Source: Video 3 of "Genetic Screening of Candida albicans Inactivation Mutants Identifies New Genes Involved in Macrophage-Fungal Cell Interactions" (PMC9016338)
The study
The authors mix conditional mutants of the fungus Candida albicans (GRACE library; one gene copy deleted, the other under a tetracycline-regulated promoter and repressed with doxycycline) with cultured macrophages, and film the co-cultures to measure when and how often fungal cells are engulfed.

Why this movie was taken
It is the example of a mutant classed as filamentous; companion videos show a yeast-locked and a wild-type-like mutant. The mutated gene is not named. Macrophages are the mouse line RAW 264.7, unlabelled. Fungal cells were stained with Calcofluor White (blue, DAPI channel) and washed before mixing; grey is transmitted light. Stated mixing ratio: 1 Candida to 4 macrophages. Single panel, wide-field, 40X objective, 37°C, 5% CO2. The methods give one image every 5 min for 4 h; the file has 55 frames, slightly more than that predicts, and no printed clock or scale bar, so exact times are unsure.

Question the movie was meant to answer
How do macrophages and fungal cells of a filamentous mutant interact over the co-culture, and are the fungal cells taken up?

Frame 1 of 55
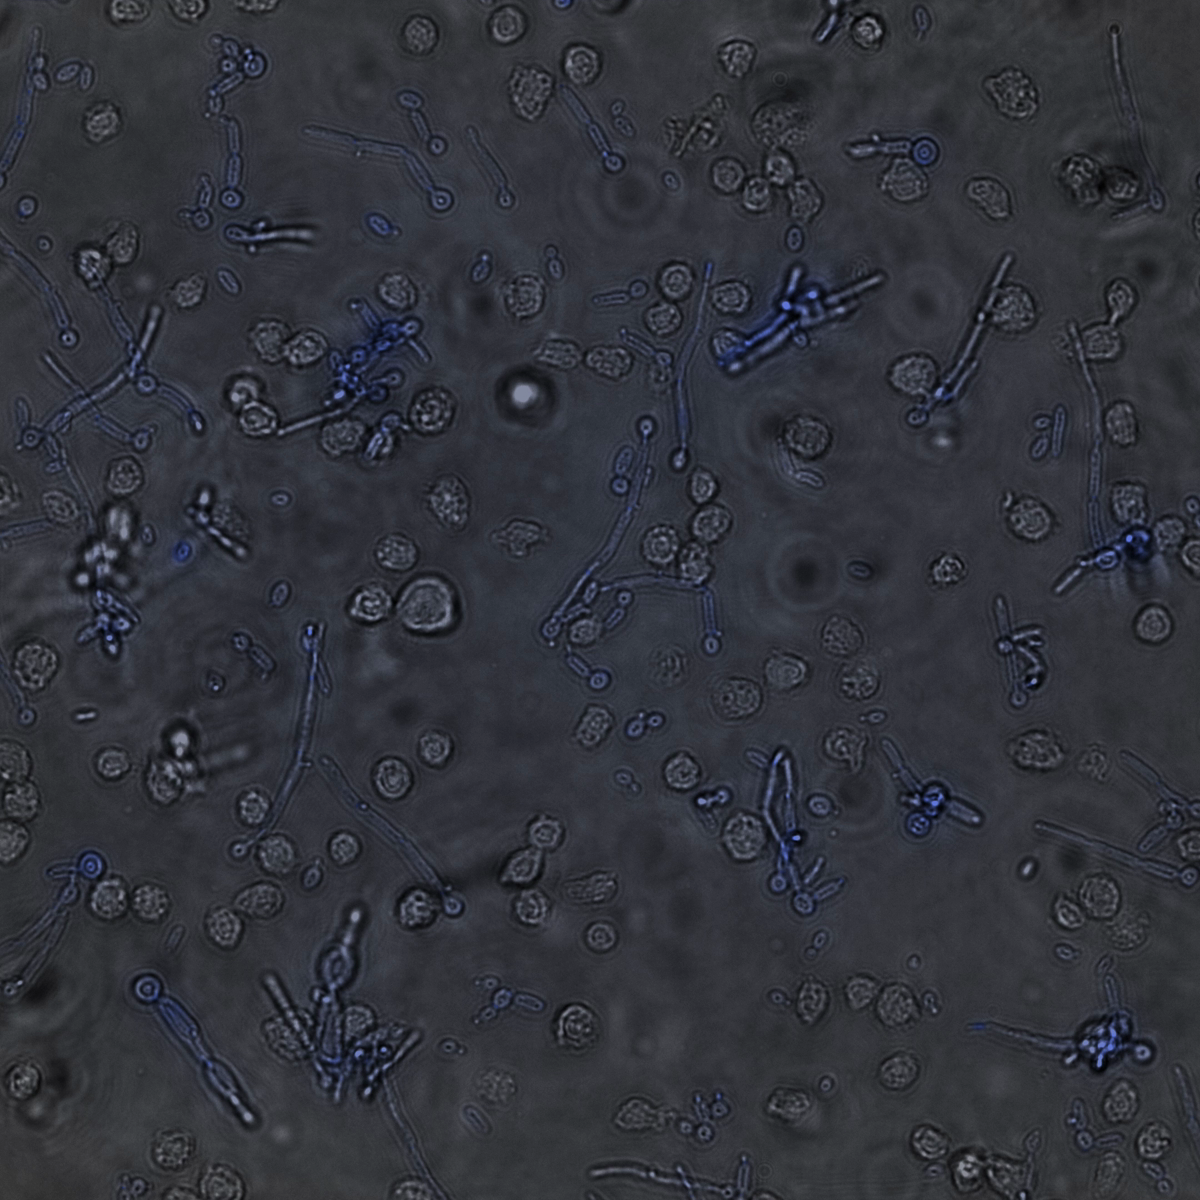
Two cell types meet here: a filamentous *Candida albicans* mutant and RAW 264.7 macrophages, the hunters. Macrophages normally recognise fungal wall mannans and β-glucans through surface receptors, then push actin-driven membrane around the target and seal it into a phagosome. A yeast cell is a small, closed target, whereas a long filament may outsize the macrophage and leave its cup open. The film asks whether this mutant's shape limits engulfment.

The fungus is already filamentous at the start: many round mother cells carry tubes several macrophage diameters long, some branched or tangled into clumps. Some tubes are pinched at cell junctions, suggesting pseudohyphae among more parallel-sided hyphae. Small oval yeast-like cells are also present, so the population is mixed. Calcofluor White, which binds wall chitin, is strongest in many mother cells and clumps and weaker along many tubes; because cells were stained before mixing, later unstained tips would probably be new wall.

The macrophages are mostly rounded and granular, with only a few irregular in outline, so most have probably not spread yet. Several already touch filaments or sit against clumps, but one wide-field image cannot separate contact or overlap from uptake, and I see no clear case of a fully enclosed filament.

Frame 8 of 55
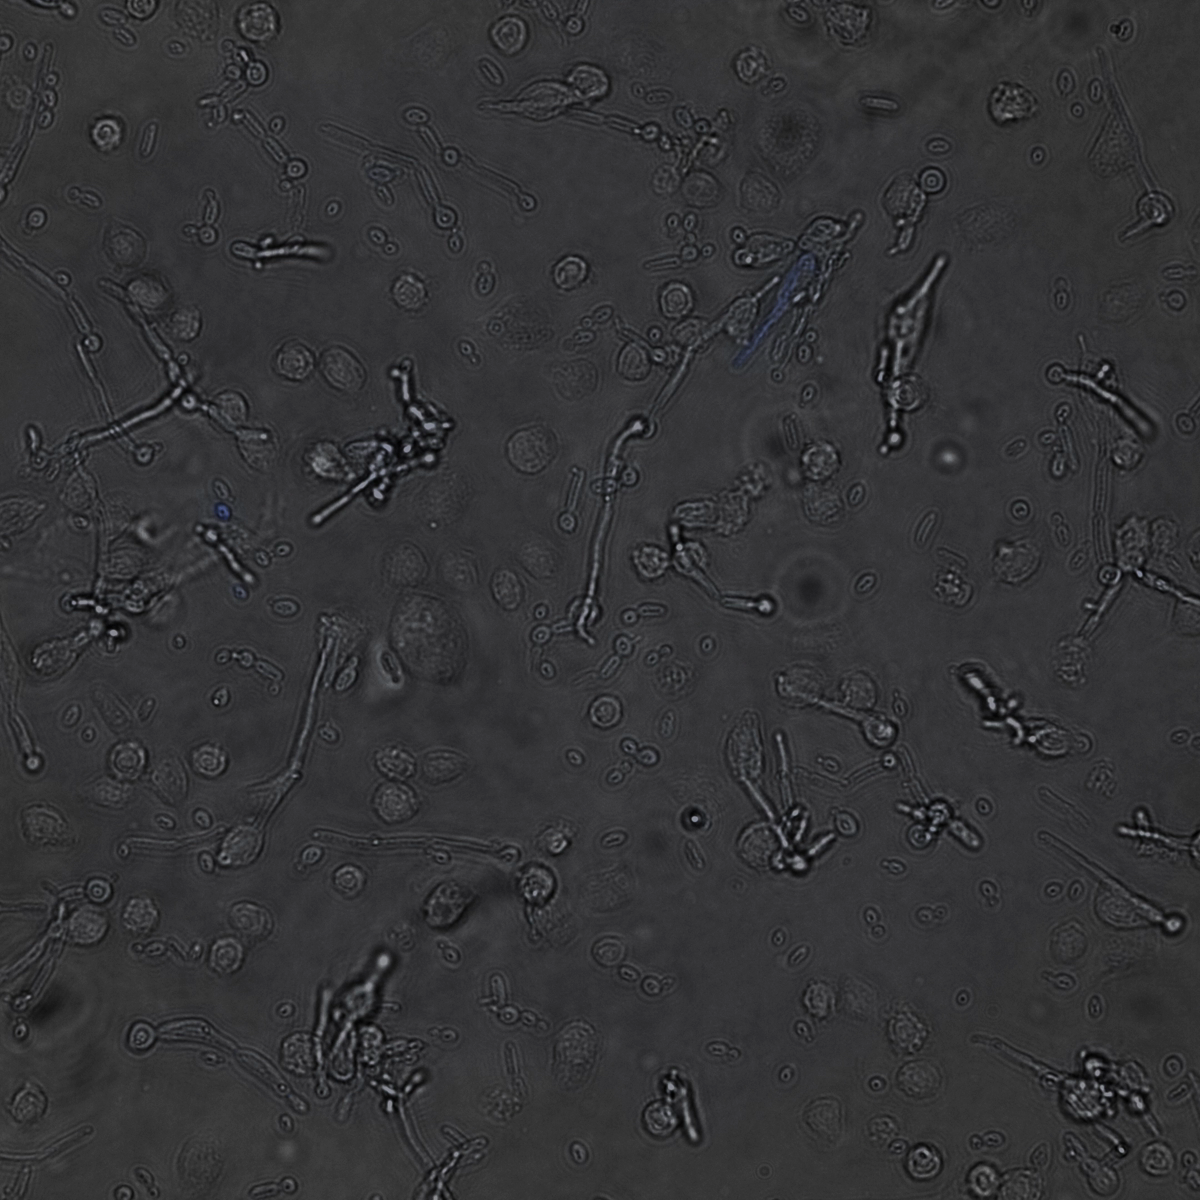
The macrophages have moved from chance contact to active attack, spreading along filaments that outsize them. The clearest case is the long filament left of centre, now held by probably three cells. A rounded macrophage closes over its mother-cell end by about frame 6; a faint, flattened cell beside the shaft grips it just below a short side peg that was there from the start; and another spreads, from about frame 5, over the far tip and a short germinated cell lying against it. A tapering sleeve of cytoplasm covers the shaft from the mother cell to the peg, probably as actin-driven membrane zippers along wall-bound receptors, but the middle of the shaft looks bare. Macrophages are known to form such open, tubular phagosomes on hyphae too long to enclose (PMC5897098). At the far upper right, another macrophage closes over a mother cell while its tubes stay outside.

Many macrophages off the filaments have flattened, as expected of settling, adhering cells. More oval yeast-like cells are visible, through settling, budding or both. Calcofluor signal falls in one step between the first two frames, background included, too abruptly for wall turnover; exposure, display or bleaching is likelier, so dim tips cannot be read as new wall.

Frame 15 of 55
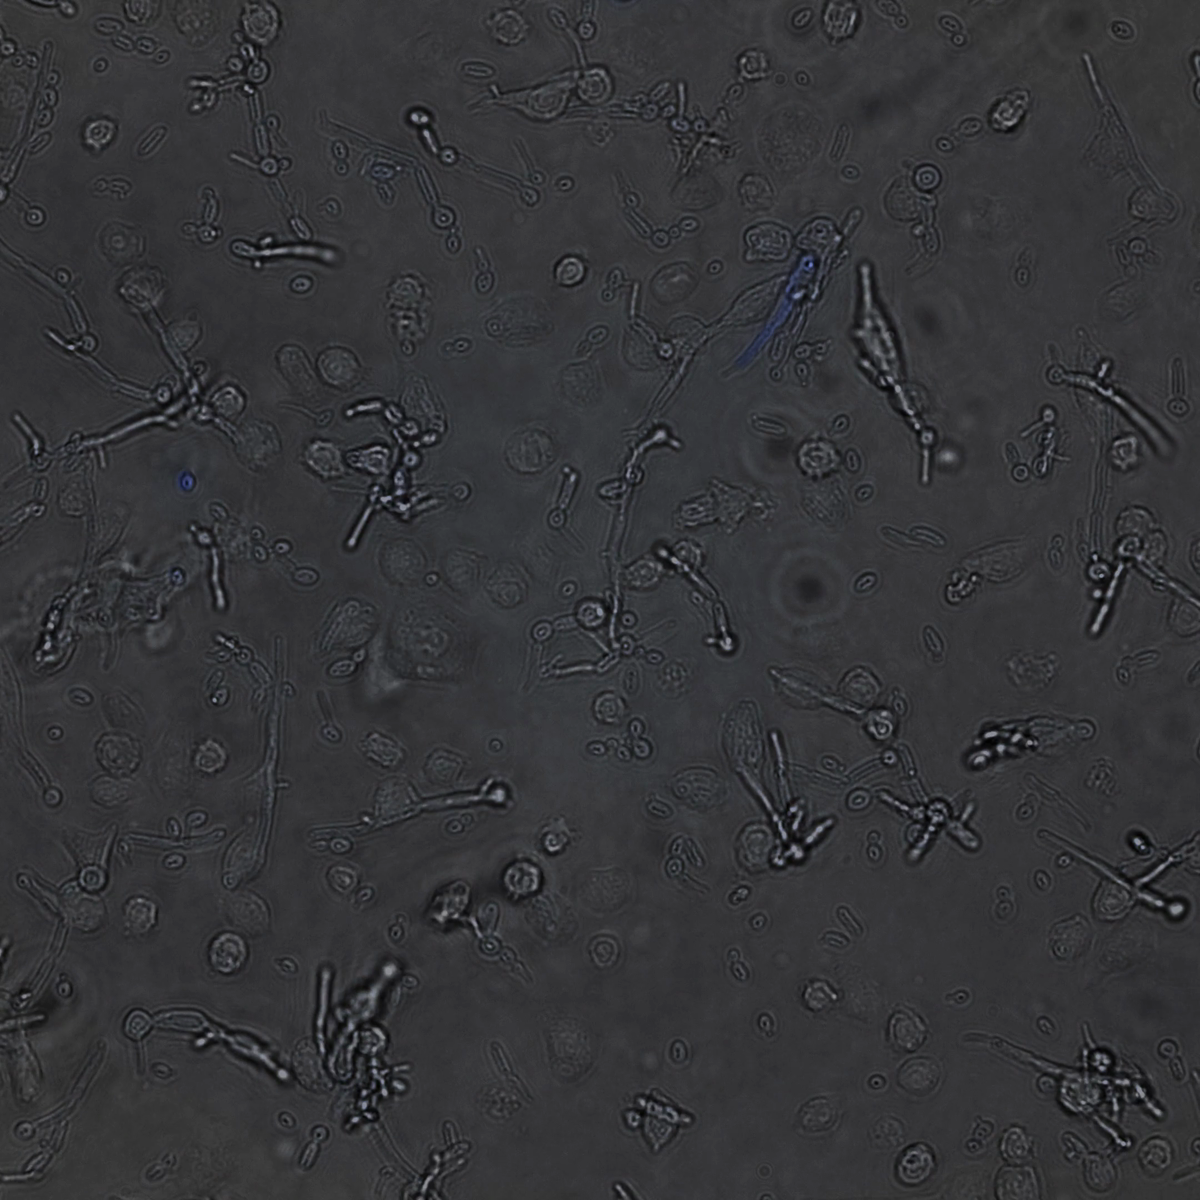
The macrophages now pull on the filaments, and one appears to carry a short fungal piece away. Between frames 8 and 9 the cell at the far end of the long filament separates from it, exposing the tip, but the short germinated cell that lay there goes with it: its tube spans the macrophage's body, with one end at the cell edge. This is a good candidate for uptake of a short filament, although it could lie against the surface. The sleeve at the mother-cell end remains. Just below, a rounded macrophage flattens against the shaft of a nearly horizontal filament by about frame 12 while that filament's mother-cell end swings upward, uncovered. Actomyosin traction through wall-bound receptors probably drives this. To the right, a branched clump is drawn into a compact mass at one end of a stretched macrophage.

The fungus keeps growing where it is free. A yeast-form cell beside the long filament germinates at about frame 8, and its tube is more than two mother-cell lengths by frame 15, while side branches lengthen on several clumps. The peg on the partly sleeved filament stays about the same length. Slower growth fits other work, where partly engulfed hyphae extend at about half the free rate (PMC5897098), though a peg may simply be idle.

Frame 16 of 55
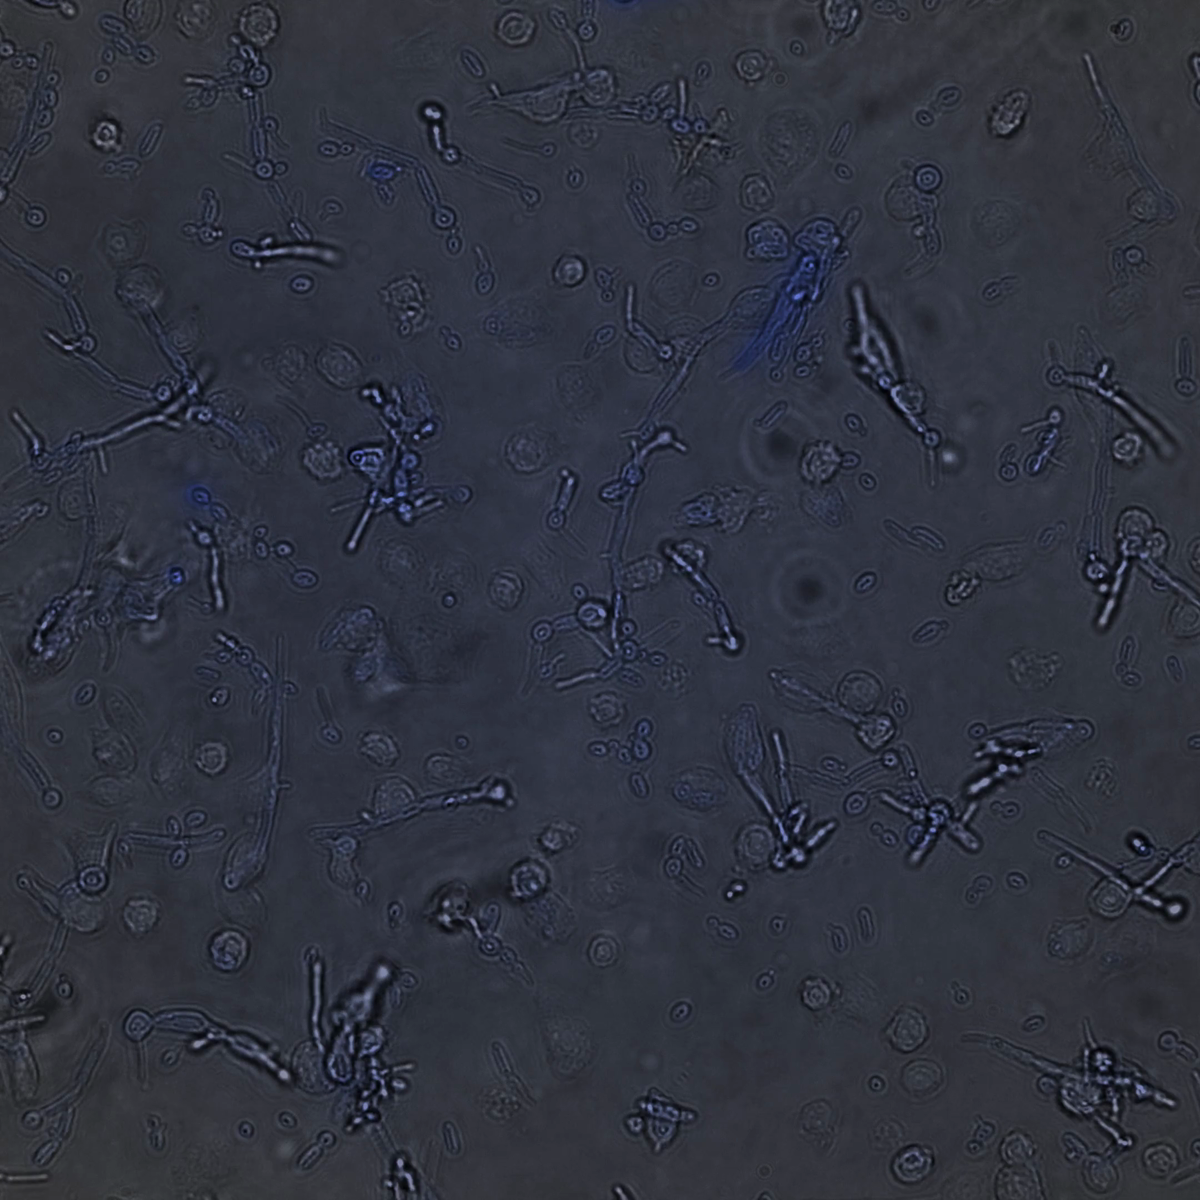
The macrophages' hold on the fungus is still changing from frame to frame, and one reaches a yeast-form cell. Below the partly sleeved filament, a macrophage that had been rounded stretches upward until its leading edge meets a budded yeast lying by the far end of the nearly horizontal filament. The filament's mother-cell end remains exposed. A yeast is a small, closed target, so this contact is better placed to become uptake than the attachments on long tubes. A second budded yeast, beside the macrophage that left the long filament's tip, loses its crisp outline between that cell and a large flattened neighbour.

To the right, the branched clump that looked compact at one end of the stretched macrophage has opened out, with branches projecting beyond the cell's edge, so it was probably gripped and turned rather than sealed inside. Left of centre, one arm of another macrophage-associated clump swings inward, probably through actomyosin traction, although drift could contribute. The sleeve has not visibly advanced.

The Calcofluor-channel rise includes macrophages and empty background, so it does not indicate new chitin or uptake.

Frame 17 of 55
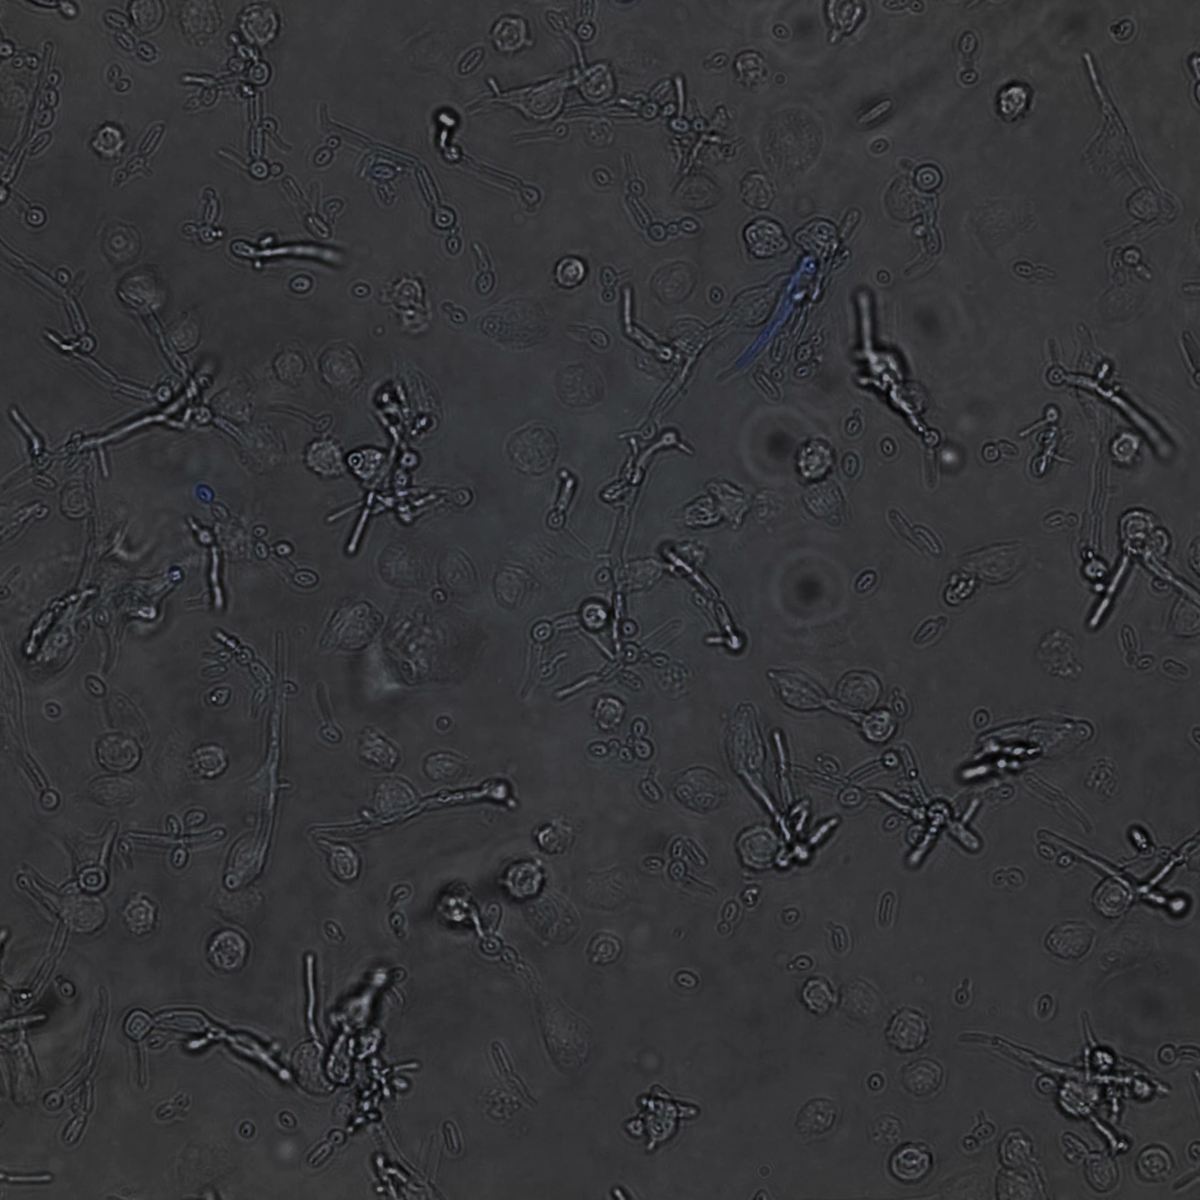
One macrophage has probably swallowed a yeast-form cell, while the others go on repositioning filaments they cannot enclose. At the far end of the nearly horizontal filament, the macrophage that had stretched up to the budded yeast is now a smooth oval. The yeast no longer lies outside it; an oval body sits within, and the yeast's narrow tube still projects toward the filament tip. Contact to apparent enclosure took one or two intervals, nominally 5–10 min, which fits published engulfment times for bound Candida (PMC3305454), though overlap in depth is not excluded. The other budded yeast now appears within the margin of the large flattened cell, a second but weaker candidate.

The branched clump on the right is folded back into a compact row beside its stretched macrophage; this swing supports gripping and turning, though the clump could be tilting in depth. Near the bottom centre, another macrophage is now a teardrop, its thin process running toward a fungal chain, probably a new or tightened attachment. The sleeve has not visibly advanced, and no long filament is clearly enclosed.

The Calcofluor haze vanished in one frame, confirming its rise was not biological.

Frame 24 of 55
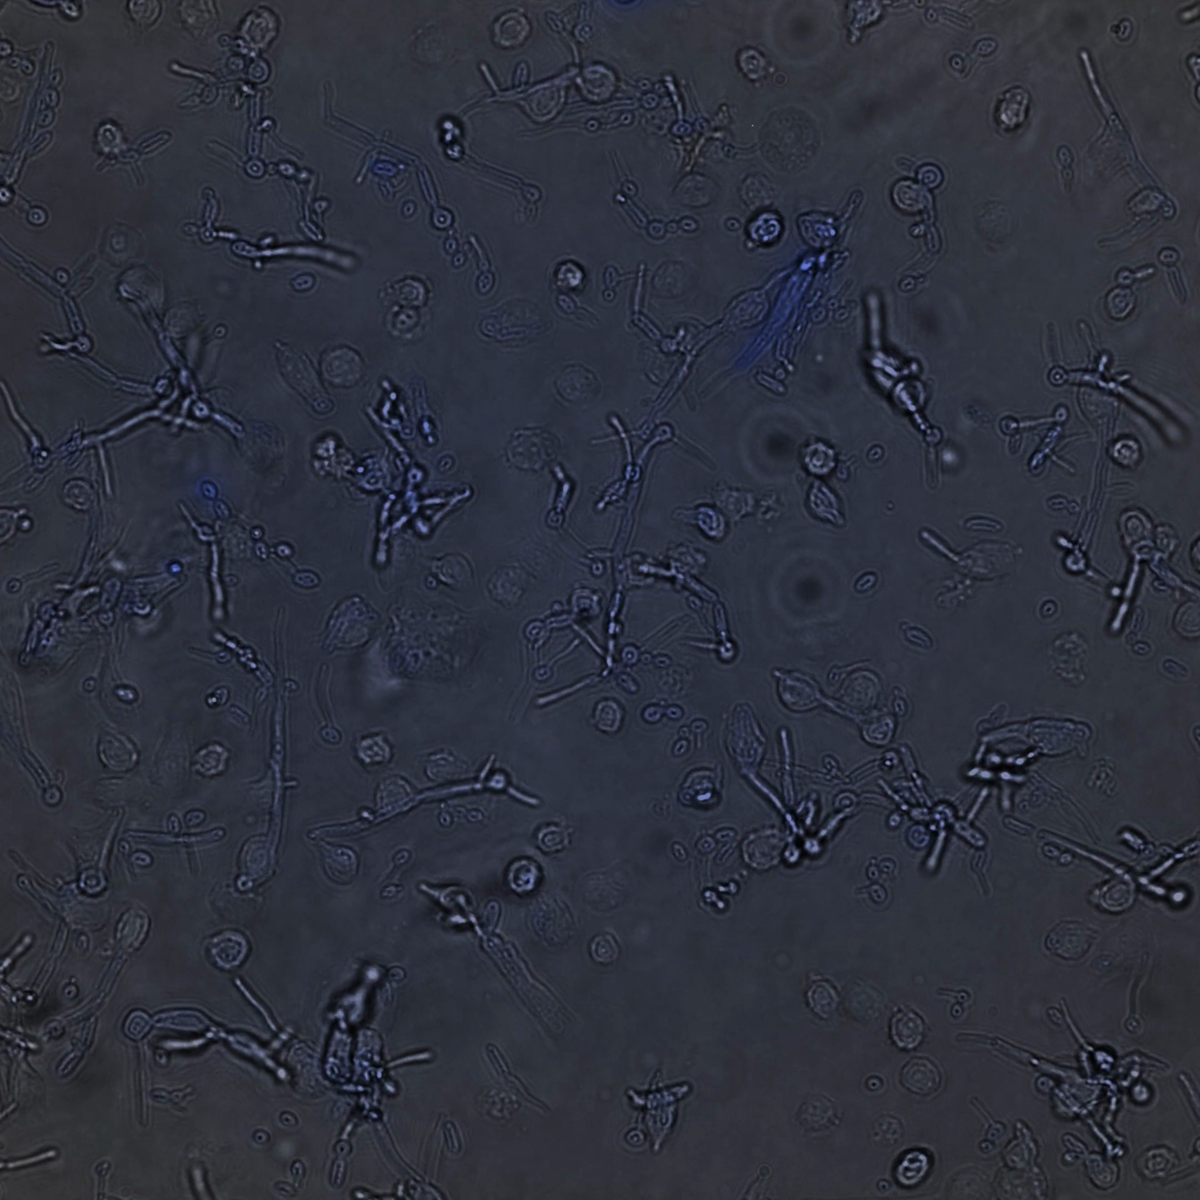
The fungus keeps extending while macrophages respond unevenly, one of them showing signs of injury. On the nearly horizontal filament, the mother-cell end now carries a clear side arm, grown from uncovered wall since about frame 17. A germ tube from the free yeast-form cell now stops just short of the macrophage above it. By contrast the peg on the sleeved filament is no longer than before, although the macrophage over that mother cell has rounded into a tighter bulb from about frame 20, its sleeve thinning along the shaft.

In the clump left of centre, a round, granular macrophage beside the branches becomes knobbly by about frame 19 and a lobed, grape-like cluster by frames 23–24. This suggests blebbing, though death is unproven without a viability dye. Right of centre, another macrophage rounds and then draws out to a point from about frame 21, with a tube-like body inside whose end pushes out its edge, probably a growing fungal cell it had taken up. A compact neighbour holds a curved inner body with raised Calcofluor signal, possibly another.

At lower left, an upright filament leans over until its tip nears a rounded macrophage. The branched clump on the right opens again. The general Calcofluor rise flickers between frames and is not biological.

